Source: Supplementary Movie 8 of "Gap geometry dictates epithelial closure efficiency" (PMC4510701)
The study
The authors grow confluent sheets of MDCK cells (dog kidney epithelium) around PDMS stencils, remove the stencils to leave undamaged gaps of chosen shape, and film the gaps to study how cell crawling and contraction of an actomyosin cable at the edge contribute to edge movement.

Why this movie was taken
It belongs to the experiments that vary the amount of fibronectin (FN, a matrix protein) coated on the substrate, intended to alter cell crawling. Three panels side by side, labelled FN 5, 20 and 40 µg/ml (left to right); 20 is the study's standard condition. Phase contrast, no fluorescent marker. The even grey area is the gap; the textured area around it is the cell sheet. All three gaps have the same design, with a wedge of epithelium pointing into the gap from below. One image every 5 min; no clock or scale bar is visible in the frames supplied. Panels may have clips of different length; a fully black panel probably means its clip has ended.

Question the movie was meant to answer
Does the amount of fibronectin on the substrate affect how the gap edge moves, its outline, and the timing?

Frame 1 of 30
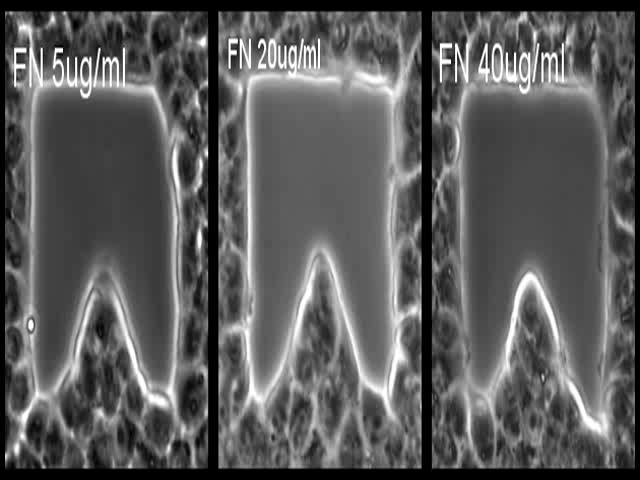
MDCK cells form a monolayer held together by E-cadherin junctions, and here the sheet surrounds bare, fibronectin-coated substrate exposed by lifting away a stencil. No cells had to be killed to make the gap, so the edge cells respond mainly to free space rather than to damage signals.

From other work, such cells have two ways to advance. They can crawl, with Rac and Arp2/3 driving lamellipodia that grip fibronectin through integrins, or they can build an actomyosin cable linked from cell to cell along the edge. Line tension in a cable should pull the edge into the gap where the gap's outline is rounded outward, as at its corners, but pull it back into the tissue at the tip of the wedge. The wedge is therefore a place where crawling and contraction should oppose each other. Varying fibronectin changes integrin ligand, and so probably the grip for crawling, with less direct effect on the cable.

At this point the sheets still hold the stencil's shape at all three doses, with fairly straight sides and a sharp wedge. Bright phase halos suggest thick, steep cell margins, and no broad lamellipodia are evident; the faint grey fringe at the 5 µg/ml tip could be an early protrusion or just halo. Cables cannot be seen without a label.

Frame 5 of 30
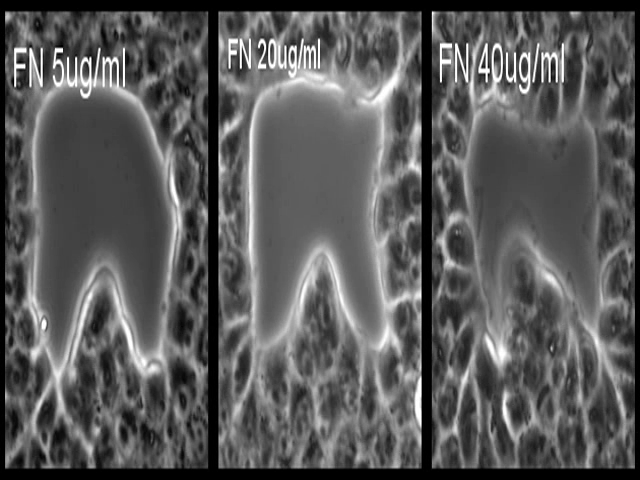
Within roughly 20 minutes, the sheet on 40 µg/ml fibronectin has switched to evident crawling. Its wedge cells first blunt the tip, then spread a thin grey lamellipodium over the tip and one flank, while their bright halo fades as the thick margin flattens. The wedge advances and broadens, and the opposite edge bows into the gap. Cable tension should resist both movements, so Rac/Arp2/3-driven protrusion, gripping through integrins, is probably winning there.

At 5 and 20 µg/ml the wedge tips barely move and stay halo-bounded, neither retracting nor clearly crawling. The faint fringe noted earlier at 5 µg/ml has not become an advance, so it was probably halo.

Corners behave more alike: cells fill the recesses beside the wedge at all doses, and the far corners round off at 5 and, less evenly, at 20. This fits tension along a cable, though crawling from two converging edges could contribute. With one gap per dose, the fibronectin effect remains suggestive.

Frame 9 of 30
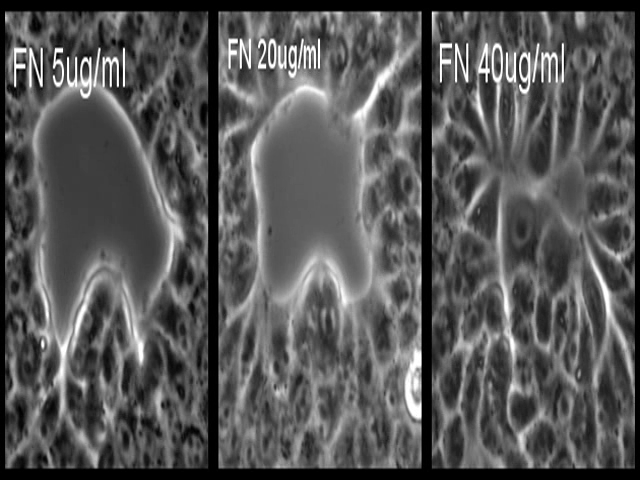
On 40 µg/ml fibronectin, crawling has nearly closed the gap by about 40 minutes. The leading wedge cell, followed by a neighbour on its flank, spreads thin enough to show its nucleus, while cells from the opposite edge stretch toward it. One flank of the wedge meets the side sheet progressively from its base, leaving a bright seam; whether E-cadherin junctions have formed there cannot be seen. Only a small pocket remains, about 5% of the starting area, ringed by elongated, converging cells. Late cable tension could also help.

The other two sheets behave more as a contractile edge would. At 20, both recesses fill and the sides move in, yet the wedge tip blunts and stays put or retreats slightly. One far corner rounds smoothly, but the other advances as a thin, weakly haloed lobe, so cells are probably crawling there. At 5, filling is lopsided: one recess fills about as fast as at 20, while the other recess and the far corners lag, and the wedge rounds without clear advance. Cable tension probably dominates at the wedge at these doses, with crawling too weak to carry the tip forward, although the cable itself remains inferred.

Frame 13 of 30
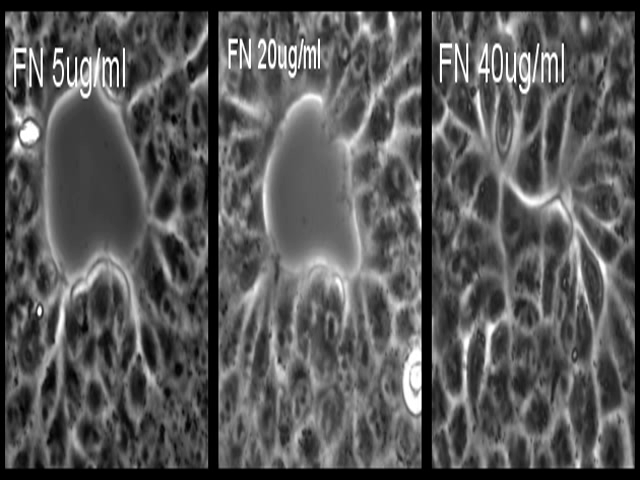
On 40 µg/ml fibronectin, the crawling fronts have met and closed the gap, at roughly 60 minutes. The last pocket shrinks steadily and disappears, and the thin wedge cells abut the opposite edge along a bright, curved seam. The spread wedge cells darken into ordinary-looking epithelium, probably thickening once their free edge is lost, as in contact inhibition of protrusion. Phase contrast cannot show whether the seam already carries E-cadherin junctions.

At 5 and 20 µg/ml, the cells beside the wedge do most of the work. The recesses fill nearly to the level of an almost stationary tip, while the sides move inward. The 5 µg/ml sheet, which lagged earlier, now fills its recesses quickly, leaving bright seams along the wedge flanks. Both outlines become smoother and more rounded, as expected if cable tension advances the corners but not the tip. Stretches of thin, weakly haloed margin, in the filling recesses and one far corner at 20 and in one recess at 5, suggest that side cells crawl as well. With the wedge nearly absorbed, tension should now point inward around most of the edge.

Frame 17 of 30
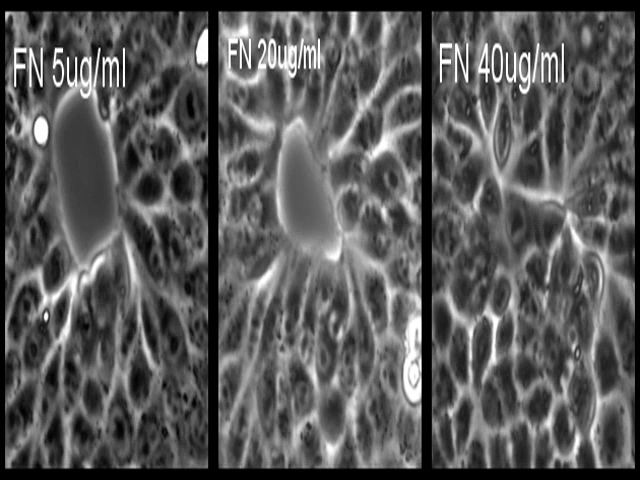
At 5 and 20 µg/ml the wedge stops being a barrier. By about 80 minutes cells on either side have drawn level with its tip, leaving no inward point for tension to pull back. At 20, the base flattens and then curves outward, becoming part of a small teardrop gap that shrinks from the sides, far end and base. Surrounding cells are elongated toward it, as if stretched by a ring. At 5, the wedge flattens into a slanted edge, one shoulder now creeping forward, and the gap narrows mainly from the sides into a long oval while its far end barely moves.

At 5, the mostly smooth, haloed margin without broad lamellipodia fits purse-string contraction around a now mostly outward-curved edge. At 20 only one flank keeps that tensed look: the other flank and much of the base are thin, streaked and weakly haloed, as spreading cells would be, so crawling probably works alongside any ring.

At 40, the closed epithelium is remodelling: the curved seam straightens and nearby cells become more compact. Residual tension across new contacts probably drives this, but junctions are not visible.

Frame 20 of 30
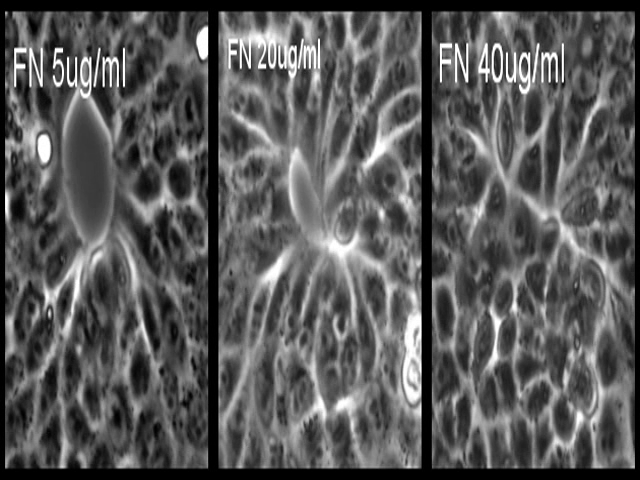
At 20 µg/ml the sheet is in its final closing phase. By about 95 minutes the small gap has shrunk to a narrow sliver, losing about three quarters of its area in 15 minutes as the sides, far end and base all move in. The cells around it are drawn into a rosette, with bright borders converging on the opening. That fits a contracting ring, whose inward pull rises as curvature increases. The thin, streaked flank persists, however, and weakly haloed margin makes up a growing share of the edge, so flattened cells are probably crawling there too.

At 5, closure is slower, with about a third of the area lost. The slanted base is drawn into a narrow end and the sides approach, while the rounded far end sharpens but hardly advances. A uniformly tense cable should round such points, so tension may be uneven, or converging cells may be zippering together there. This tempers the earlier purse-string reading.

At 40, the seam straightens further as the closed sheet settles.

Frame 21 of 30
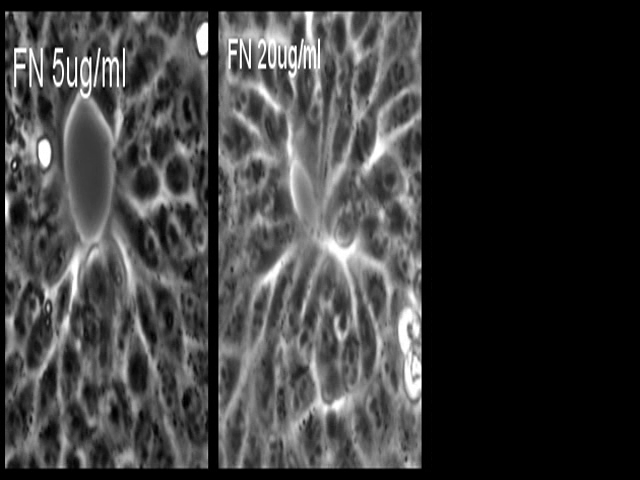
At 20 µg/ml the sheet keeps sealing its last sliver, now mainly from the two ends. Over these 5 minutes the far end moves in and leaves smooth, thin grey cell material where bare substrate had been, while the flank and base that lack a bright halo stay flat and streaked toward the opening. Such thin, halo-free margins are what spreading cells look like, so crawling probably contributes to this final step. The opposite flank keeps a bright, smooth, curved rim, as a tensed edge would, and the rosette of stretched cells persists. Closure here thus looks mixed rather than purely purse-string.

At 5 µg/ml the edge barely moves: the two ends draw in slightly and the base looks a little blunter, with a continuous halo and no visible lamellipodia. That slow rounding is compatible with cable tension, but the change is too small to weigh against zippering.

The 40 µg/ml clip has ended, well after its gap closed.

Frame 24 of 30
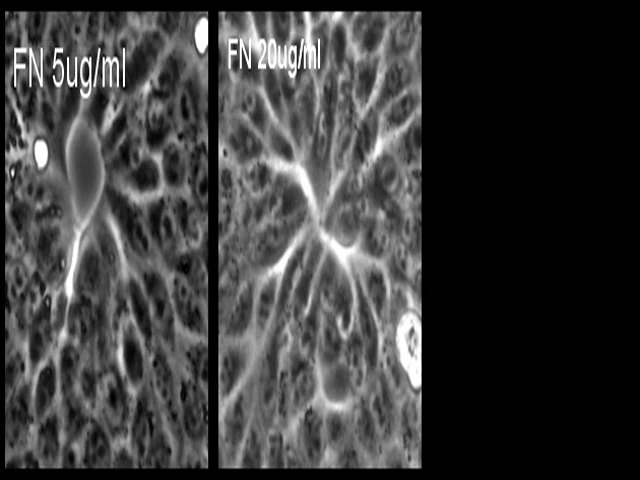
At 20 µg/ml the sheet has completed closure, by about 110 minutes. The last opening narrows to a slit and then becomes a bright seam where its flanks meet, continuous with the cell borders radiating from it. The rosette of stretched cells persists, so tension has probably not yet relaxed. Whether the new contacts already carry E-cadherin cannot be seen.

At 5 µg/ml the gap loses roughly half of its area over 15 minutes as its sides approach and both ends shorten. The far end, which had hardly moved, now advances, about half of the distance in one 5-minute step: its sharp halo becomes diffuse and grey material fills the tip, suggesting a thin protrusion there. The base narrows to a point continuous with a bright seam, as if the converging flanks were zippering. The sides stay smooth and haloed, compatible with cable tension, so even at this dose closure is probably mixed.

Closure order now follows fibronectin dose, with only one gap per dose.

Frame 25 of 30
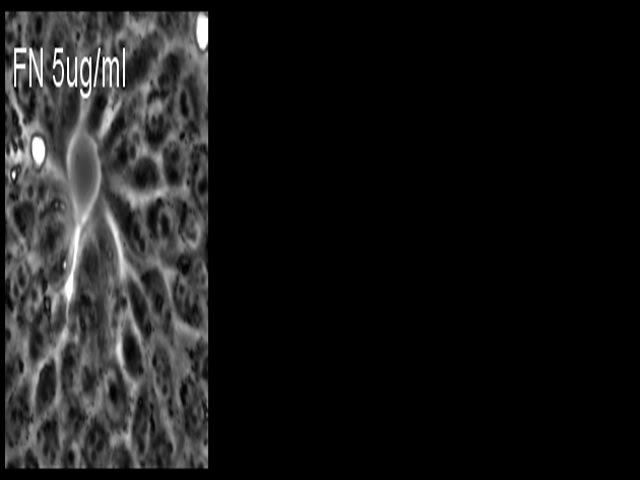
At 5 µg/ml, the last open sheet keeps closing at about 120 minutes, losing roughly a quarter of its remaining gap area in 5 minutes. The far end advances most, followed by one side, while the opposite side hardly moves and the base shortens less. Diffuse grey material again occupies the space the far end has crossed, so its previous jump was not isolated. Thin cells are probably spreading there, or neighbouring flanks are meeting and zippering shut; phase contrast does not separate these well.

The remaining edge is still smooth, haloed and mostly curved outward, and the neighbouring cells still point toward it, compatible with a tensed actomyosin ring. A ring with uniform tension and resistance would draw in more evenly, so cells around the gap probably differ in grip, stiffness or cable tension.

The 20 µg/ml clip has ended just after closure, so whether its stretched rosette relaxes is not shown.

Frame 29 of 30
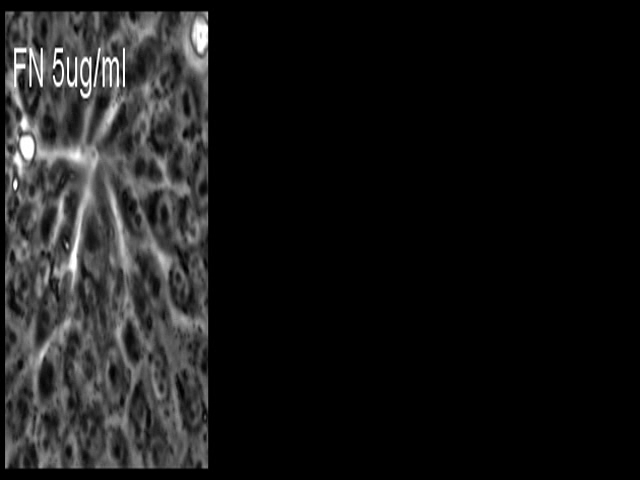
At 5 µg/ml the sheet all but completes closure, by about 140 minutes. The base now leads, reversing the earlier pattern: its narrow end sweeps toward the far end, lengthening the bright seam behind it, while the far end advances much less. The flanks also swap roles. The one that lagged covers most of the remaining width, chiefly in the last 10 minutes, while the opposite one hardly moves.

The teardrop gap becomes a small, nearly round hole, then a point. Retracting its most sharply curved end is what a tensed actomyosin ring should do, so purse-string contraction gains support; zippering of the converging flanks probably helps. Thin grey material fills part of the opening late on, so spreading cells may assist, though halos overlap in so small a hole. Any pinhole left is hard to tell from a granule.

The borders radiating from the closure point stay bright and mostly straight, and the one behind the advancing flank brightens steadily, suggesting neighbours remain under tension, though cell height also affects brightness.

Closure took about 60, 110 and 140 minutes at 40, 20 and 5 µg/ml, consistent with fibronectin supporting edge advance, but with one gap per dose.

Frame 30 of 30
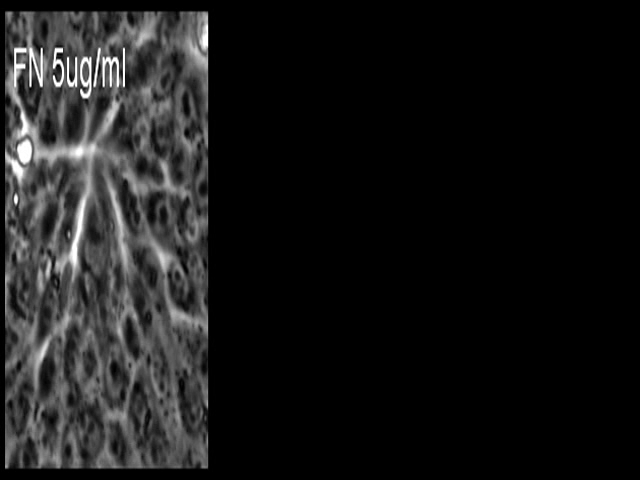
At 5 µg/ml the sheet completes closure, by about 145 minutes. The possible pinhole left at the previous time point is gone, and the bright borders now run into one another at a single vertex, so the last opposing edges have met. A remnant this small could be sealed by the final contraction of a ring, by spreading cells or by both, and phase contrast cannot separate them or show whether E-cadherin junctions have formed.

The rosette outlives the hole. Most radiating borders stay straight, and cells along the long seam shift slightly toward the vertex, which suggests the tissue is still pulling inward. The border behind the last-closing flank stays as bright as before and now reaches the vertex, so it marks a lasting contact line; its brightness may reflect cell height as much as tension.

The clip ends before any relaxation like that seen at 40 µg/ml. Full closure at 5 is therefore nearer 145 minutes, leaving the dose order unchanged.

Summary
MDCK sheets close gaps by two cooperating processes: cells crawl on fibronectin through integrins, and an actomyosin cable probably pulls on the edge. The cable favours outward-rounded corners and resists advance of the wedge tip.

At 40 µg/ml, wedge cells spread broad, thin lamellipodia by about 20 minutes, met cells advancing from the opposite side and closed the gap by about 60 minutes. The closed sheet then straightened its seam and its cells became more compact.

At 20 and 5 µg/ml, the wedge tip hardly moved while neighbouring cells filled the recesses and drew level with it by 60-80 minutes. The edges became rounded, surrounded by stretched cells, as a contracting ring would produce. Closure was nevertheless mixed: thin, weakly haloed margins appeared at 20 by about 40 minutes, in one far corner and later along a flank and the base, and at 5 there was probable late spreading or zippering. The gap closed by about 110 minutes at 20 and about 145 minutes at 5. Cable, myosin and junctions were never visible, so contraction is inferred from shape and movement.

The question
The movie answers partly. Timing follows dose: the 40 µg/ml sheet is closed by about frame 13, the 20 by frame 23 and the 5 by frame 30. By frame 9 about 5%, 50% and 63% of the starting area remained open. Outline differs too. In frames 5-9 the wedge advances and broadens at 40, whereas at 5 and 20 it stays put while the recesses fill and the gap becomes a smooth oval or teardrop (frames 13-20). This fits fibronectin promoting crawling that can overcome tension at the wedge. The difference between 5 and 20 is mainly in speed, with less thin, spreading margin at 5. In the companion inhibitor movie at 20 µg/ml, a similar gap under Arp2/3 inhibition kept a smooth, haloed outline resembling that at 5 and was still open at 195 minutes, whereas under myosin inhibition the edge stayed ragged and wedge cells pushed fingers forward. That supports crawling setting speed and tension holding back the wedge. There is one gap per dose and no molecular marker, so the effect and its mechanism remain suggestive.

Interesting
1. At 40 µg/ml, wedge cells spread very thin, then regained an ordinary epithelial appearance after contact. This could reflect contact-triggered loss of Rac activity. The shape change is clear, the cause uncertain; a Rac biosensor with E-cadherin-GFP could test it.

2. At 5 µg/ml, the far end stalled, then jumped forward between frames 22 and 23, and later the base and the flank that had lagged took the lead. Cable tension or grip may vary around the edge, or flanks may zipper together. I am moderately sure of the sequence, unsure of the cause. Myosin-GFP, local laser cuts and traction force microscopy could separate these.

3. Stretched rosettes remained at the end of the 20 and 5 µg/ml clips, just after closure. At 40 µg/ml the seam straightened, yet elongated cells still radiated from it about 35 minutes after closure, so stretched neighbours need not mark purse-string closure alone. Whether tension lasts longer at low fibronectin cannot be judged here. Longer filming and laser ablation of radiating borders, across replicate gaps, would test it.

